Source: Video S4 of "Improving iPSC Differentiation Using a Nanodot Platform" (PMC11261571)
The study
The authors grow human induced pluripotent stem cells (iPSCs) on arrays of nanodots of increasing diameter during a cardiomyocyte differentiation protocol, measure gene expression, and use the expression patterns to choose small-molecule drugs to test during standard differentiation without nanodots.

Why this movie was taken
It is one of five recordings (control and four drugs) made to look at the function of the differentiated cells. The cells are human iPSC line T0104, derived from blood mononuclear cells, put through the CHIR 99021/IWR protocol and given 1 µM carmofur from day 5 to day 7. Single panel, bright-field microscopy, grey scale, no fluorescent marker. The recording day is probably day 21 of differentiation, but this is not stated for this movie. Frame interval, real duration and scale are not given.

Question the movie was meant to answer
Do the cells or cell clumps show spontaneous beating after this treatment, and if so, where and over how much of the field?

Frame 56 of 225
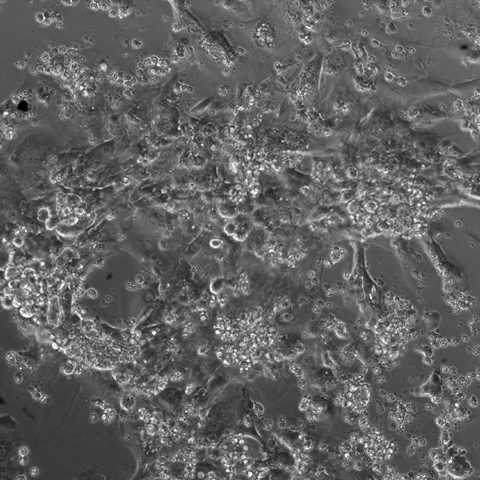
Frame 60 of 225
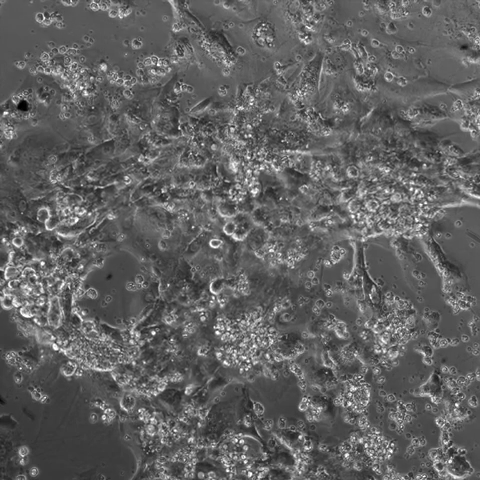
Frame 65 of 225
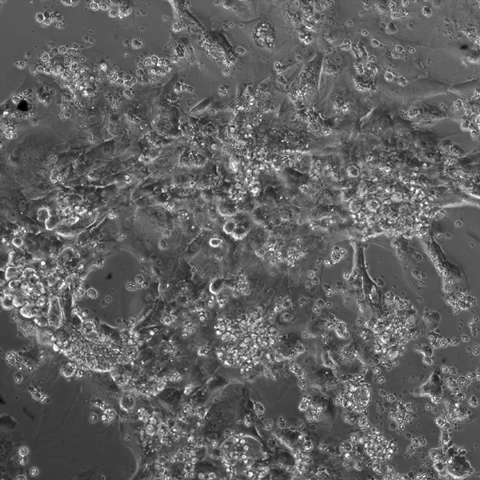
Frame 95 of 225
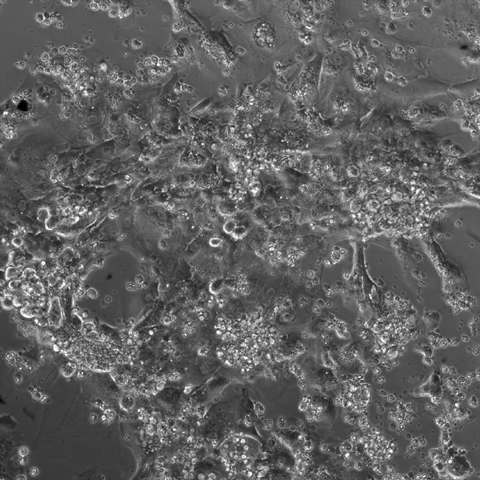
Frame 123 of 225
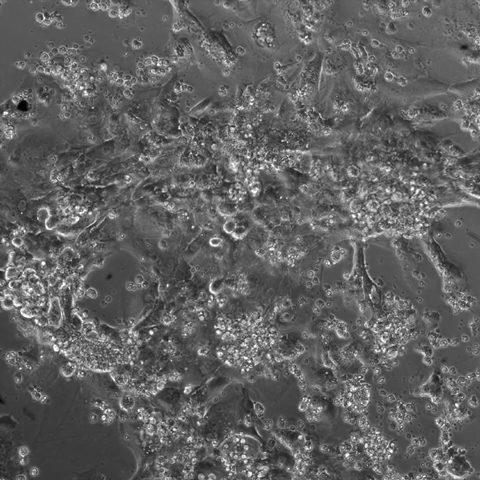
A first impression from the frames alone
Contraction starts almost together, but patches relax in a fixed order in both complete beats. The patches start shortening within about a frame of each other. They then let go in sequence: centre-facing side of the large mound, its far side, the clump and the mound below the gap, and last the packed central mound and overlying round cells. The same order follows frames 52 and 142, so it is a property of the tissue. Inference: patches may differ in action potential duration, calcium removal or elastic load, for example through a mix of cardiomyocyte subtypes or maturity, or through different amounts of stromal tissue. If the cause is electrical, the spread in repolarisation would be large compared with the spread in activation.

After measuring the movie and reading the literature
Heart-cell patches contract together, relax in fixed order
In one dish of stem-cell-derived heart cells, eight shortening patches began each of two beats within about two frames of each other but let go over about eleven frames in nearly the same order both times, a pattern that resembles published work.

Heart muscle must be switched on together and released in good order. In this carmofur-treated culture, clumps of iPSC-derived cardiomyocytes joined by flatter tissue beat two complete times and begin a third.

The cause cannot be tested here. That would need voltage, calcium or force from the same patches, or contraction blocked; the movie offers only motion, without a frame rate.

What can be seen is clear. Eight separate patches truly shorten. Their half-contraction times span about 2 frames; their half-relaxation times span about 11. Seven of 8 start within a frame of the median in beat 1 (6 of 8 in beat 2), but only 3 and 2 of 8 half-relax within a frame. The relaxation order is kept in 27 of 28 patch pairs. Over 357 small blocks, the relaxation map repeats at rank correlation 0.99. A second tracking method agrees, and a synthetic common time course yields little false spread.

The first reader's order holds: large mound, centre-facing then far side; the clump above the gap and the mound below it; then round cells and packed centre. Three corrections are needed. About a third of blocks start more than a frame from the median. The round cells start 3-4 frames late and are probably carried. Patches at the bottom relax later than the packed centre. Onset order is also repeatable, though its range is small.

Relaxation is only weakly related to onset here, so contraction duration differs by place. Some sites travel 15-25% further as the upper mound lets go. I first read this as extra shortening, but in local strain 0 of 8 patches overshoot by 10% in both beats: they are pulled. I infer a mixed intrinsic and mechanical origin, about 0.55; the reader's list of causes is reasonable but undecided.

The pattern repeats, more weakly, in 2 of 4 other movies (NSC-663284 and KPT-330), where onset is looser and relaxation partly follows it. The control clump moves too little to count, and BRD K98 does not beat. It is not a carmofur effect.

The source paper reports only beating area. The nearest paper, PMC9299844, mapped start time and contraction duration separately and found local differences despite uniform action potentials. PMC7511828 describes relaxation that starts away from the excitation origin, and PMC4700458 regional action potential durations with near-simultaneous activation. What is left is a well-measured example in one field: real, of a known kind, of modest interest.

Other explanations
1. Purely mechanical (adhesion, elastic load). For: pulled sites and looped paths, published precedent and model. Against: broad field-scale trend (plane r2 0.55-0.56) across separate shortening patches, with 0 of 8 showing strain overshoot >10%; not decisive. About 0.2.
2. Purely electrical or calcium duration differences. For: distinct action-potential-duration regions under blebbistatin in day 21-24 hESC clusters; 8 shortening patches differ by 11 frames. Against: no electrical data here; pulled sites show mechanics matters somewhere. About 0.2.
3. Relaxation simply follows conduction. Against: onset range about 2 frames against relaxation about 11, weak correlation. For a small part: onset order is repeatable, and rho is 0.46-0.57 in NSC and KPT. About 0.03 as main cause.
4. Carried cells only. True of round cells and left mound, not of the whole pattern.
5. Codec, drift or flow error. Against: second method, synthetic test, shifted key frames. About 0.02.

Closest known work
Nearest: PMC9299844 (opened). hiPSC-CM monolayers on glass or plastic mapped in grid squares for start time and contraction duration (CD50); high and low values lie side by side, the example profile is constant beat to beat, action potentials are uniform, and cell heterogeneity plus adhesion are proposed. Same: start and duration mapped separately, local duration differences. Differs: commercial monolayers, not mixed clumps; I saw no stated relaxation order among clumps in the passages read.
PMC7511828 (opened): hiPSC-CM sheets; contraction from multiple sites, relaxation wave from the geometric centre, not the excitation origin; passive stretch discussed. Same: spatially ordered relaxation unlike activation. Differs: one sheet, centre-out.
PMC4700458 (opened): day 21-24 hESC-CM clusters under blebbistatin; activation usually <15 ms, action-potential-duration differences about 100 ms, distinct regions. Same: the proposed electrical form. Differs: voltage only, no motion.
Left as new: only the repeatable relaxation order across 8 patches in a mixed, clumpy culture, in one field.

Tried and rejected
Withdrawn after a check: the idea that late clumps shorten further as early ones let go; 0 of 8 patches exceeded plateau strain by 10% in both beats. Rejected: codec, flow-bias and carried-cell explanations for the whole pattern; conduction as main cause; a carmofur-specific effect. Failed runs: full-length flow did not finish, cross-correlation stopped on an unsupported argument (rewritten). Not possible: absolute times, voltage, calcium, force, longer recordings.

